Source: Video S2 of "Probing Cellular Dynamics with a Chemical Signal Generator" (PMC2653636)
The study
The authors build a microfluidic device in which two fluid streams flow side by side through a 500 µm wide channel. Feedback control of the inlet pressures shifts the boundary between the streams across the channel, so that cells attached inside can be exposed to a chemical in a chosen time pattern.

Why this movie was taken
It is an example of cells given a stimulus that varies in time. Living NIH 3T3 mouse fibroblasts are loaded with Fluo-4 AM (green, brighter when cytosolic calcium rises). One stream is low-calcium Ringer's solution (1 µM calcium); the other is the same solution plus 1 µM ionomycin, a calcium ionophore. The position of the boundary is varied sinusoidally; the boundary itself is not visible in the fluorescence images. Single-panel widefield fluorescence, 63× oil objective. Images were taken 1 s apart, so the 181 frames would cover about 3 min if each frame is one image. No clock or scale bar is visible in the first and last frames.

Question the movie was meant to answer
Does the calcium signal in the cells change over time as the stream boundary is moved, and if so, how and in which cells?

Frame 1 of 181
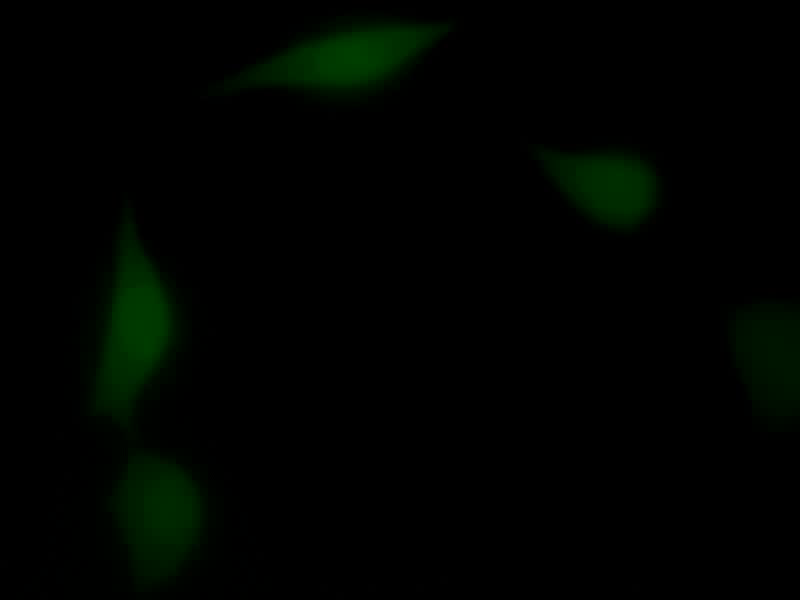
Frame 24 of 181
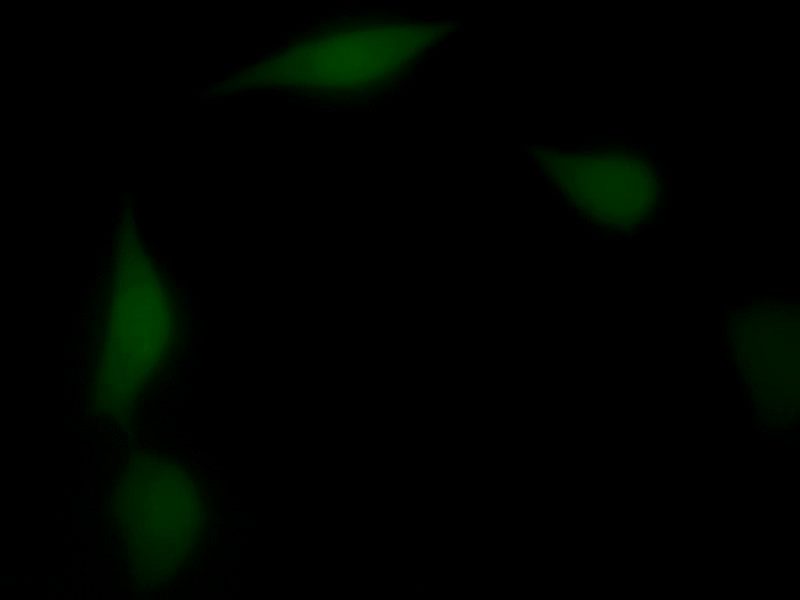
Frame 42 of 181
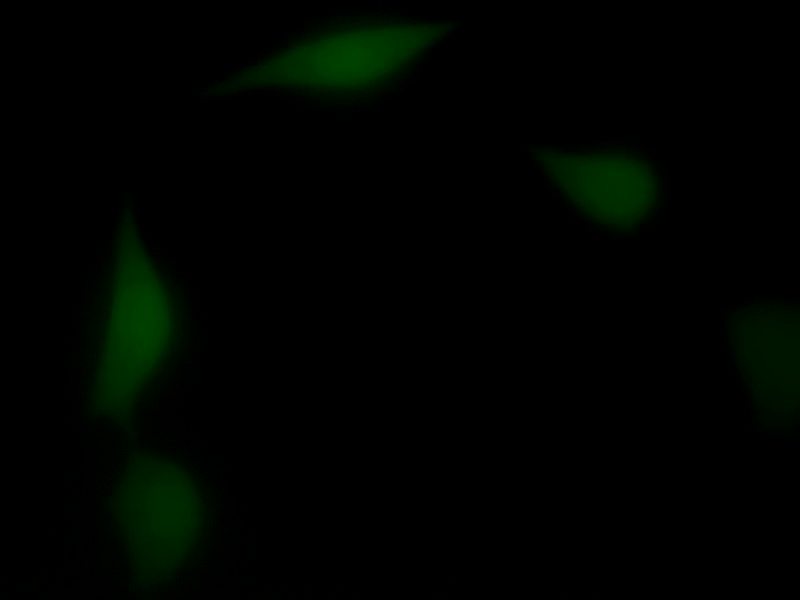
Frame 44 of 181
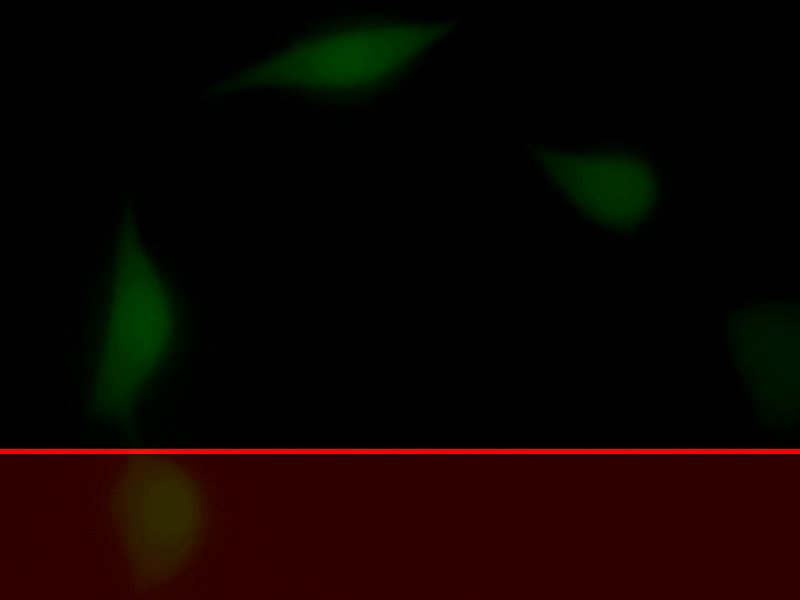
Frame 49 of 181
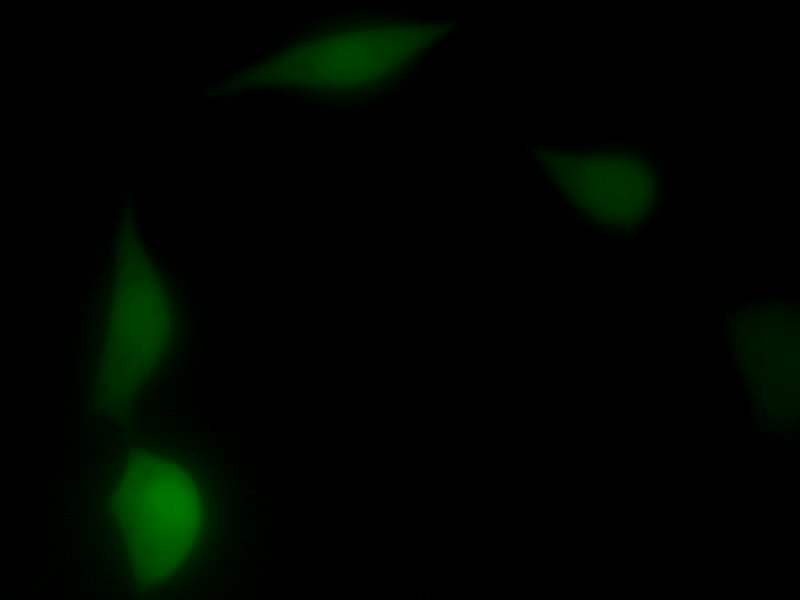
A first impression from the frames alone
The cells brightest at rest show the smallest fold rise, and the faintest cell shows the largest. Seen: at rest the two spindle-shaped cells are brightest and the cut-off cell faintest. During stimulation the cut-off cell rises almost fivefold and the lowest and teardrop-shaped cells rise severalfold, while the neighbour rises much less in proportion and the far spindle-shaped cell only modestly. Established: a simple difference in dye amount or cell thickness scales rest and peak together and should leave fold change unchanged. Inference: brief coverage can explain the far cell but not the neighbour, which is covered about as long as the cut-off cell. The spindle-shaped cells may start at higher calcium, hold calcium-insensitive or compartmentalised dye, or carry enough Fluo-4 to act as an added calcium buffer. Buffering would lower the rise and slow the final decay, and the neighbour is indeed slow to clear after the last deep pulse. The notes treat resting brightness as mainly loading or thickness, which alone does not predict this relation. Only five cells are available, and background offset matters most in the faintest one.

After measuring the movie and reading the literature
Dimmer cells show larger relative calcium rises
In all five fibroblasts of one movie, pulsed with a calcium ionophore, the dimmer a cell is at rest the larger its relative rise, but dividing by resting brightness, a cut-off dark level and unequal exposure could produce most of that order, and the paper already plots it for four of the five.

What would decide the cause, a dye dose series, calibration and raw dark frames, is not available, so only the ranking is established.

The first reader saw it correctly. In 5 of 5 fibroblasts, resting brightness and proportional rise run in opposite order: far and neighbouring spindle cells 1.50 and 2.41 times, teardrop 3.50, lowest 3.87, cut-off 4.84. Noise and saturation do not explain this.

Three ordinary factors weaken the step to biology. The far cell lay under ionophore about 3 s per pulse, the others 5-10 s. Fold is rise divided by rest, and among the four well-exposed cells randomly reassigned rises give a perfect inverse order in 33% of shuffles; including the far cell it is 6.7%, which is less easily dismissed. Finally, the dark level appears to be lost: background is exactly zero, and a thin process reads 23 at peak but 0.06 at rest. As the cells dim, it falls linearly to zero while they still read 35-44. Depending on method and assumptions, about 4-24 grey levels are missing. Restoring 20 brings the teardrop, lowest and cut-off cells to 2.59, 2.70 and 2.84, leaving neighbour and far cell at 1.93 and 1.33. The order survives, so this is not the whole story.

Against my reading stands the neighbour. It was covered longer than the teardrop cell (8, 8, 6 against 6, 6, 5 s) yet rose less and more slowly. That is a real difference in one cell. Resting brightness differs by only 12% between the two, too little, I infer, for dye buffering to explain it. Slow clearance is mixed: final F/F0 is 1.22-1.37 in all five and the neighbour's time constant matches two dimmer cells, but it lingers between 1.8 and 1.5 times rest. Higher resting calcium and insensitive dye remain untested.

Video S1 (4 cells) has the same sign, rho -0.8, but shuffling gives that or lower in 83% of cases. One pair at matched position and pulse history supports the reader, 2.66 against 2.18, becoming equal only if 30 display levels are restored.

The paper plots the same order for 4 of these 5 cells in Fig. 2j, without relating it to brightness; its supplement describes simple division by the first five points and no dark subtraction that I found. That Fluo-4 transient sizes need calibration is documented (PMC10880540). I score it as an accurately seen, ordinary ranking with one unexplained cell.

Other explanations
1. Fluo-4 as added calcium buffer (about 8%). For: if dye dominates buffering, absolute rise follows calcium released and fold falls with load; the neighbour rises slowly and its 1.8x-1.5x interval is long. Against: a 12% difference in rest is too small to explain neighbour against teardrop (inference); neighbour tau equals that of two dimmer cells. Untested: dye dose.
2. Calcium-insensitive or compartmentalised dye in spindle cells (about 8%). Against, weakly: core and periphery folds in the neighbour are 2.20 and 2.34, and final F/F0 is uniform; the missing dark level inflates dim peripheral folds, so this does not exclude it.
3. Higher resting calcium in spindle cells (about 7%). Would lower fold; one wavelength cannot separate it from path length. Untested.
4. Cell shape (about 5%): both low-fold cells are elongated, eccentricity 0.91-0.94 against 0.72-0.81; 2 of 5 cells, one under-exposed.
5. Saturation (about 1%): no pixel above 187 and clear dips between pulses in the neighbour.

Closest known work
PMC2653636 (opened, nearest): same cells, same fold order for 4 of 5 in Fig. 2j. Left as new: the cut-off cell and the stated link to resting brightness, which I do not establish as biology. PMC10880540 (passages opened): Fluo-4 intensity depends on dye concentration, path length, excitation and detector, so transient sizes need calibration; sensory neurons, not this relation. PMC7322130 (passages opened): background-subtraction error on CCD cameras can make the Fura-2 ratio up to twice its real value; same class of error, other dye. Openings only, not opened: PMC2612132 (dF/F depends on staining quality, voltage dye), PMC4285738 (indicators and endogenous buffers at nerve terminals). None of the search results seen plots fold against resting brightness in ionomycin-pulsed fibroblasts.

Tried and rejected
Nominal coverage as the reason for the neighbour: rejected. Lost dark level as the whole story: rejected, order kept at all seven offsets. Saturation: rejected. Overlay dimming: green ratio 0.90-1.04 across overlay on/off, too small to matter. Compartmentalised dye by core/periphery: inconclusive; in the cut-off cell the core has the larger fold, 5.11 against 4.62. Slow clearance as a mark of bright cells: partial, see late decay. Coverage count in a check was wrong (boolean product), replaced in a check. Video S1 as a repeat: uninformative under shuffling at every offset, P 0.58-0.83; rho between rest and absolute rise there is +0.8, as loading or thickness would give. First pulse there: dim D 1.63, bright B 1.43, C 1.97, so C does not follow the order, but C lay deeper in the stream.

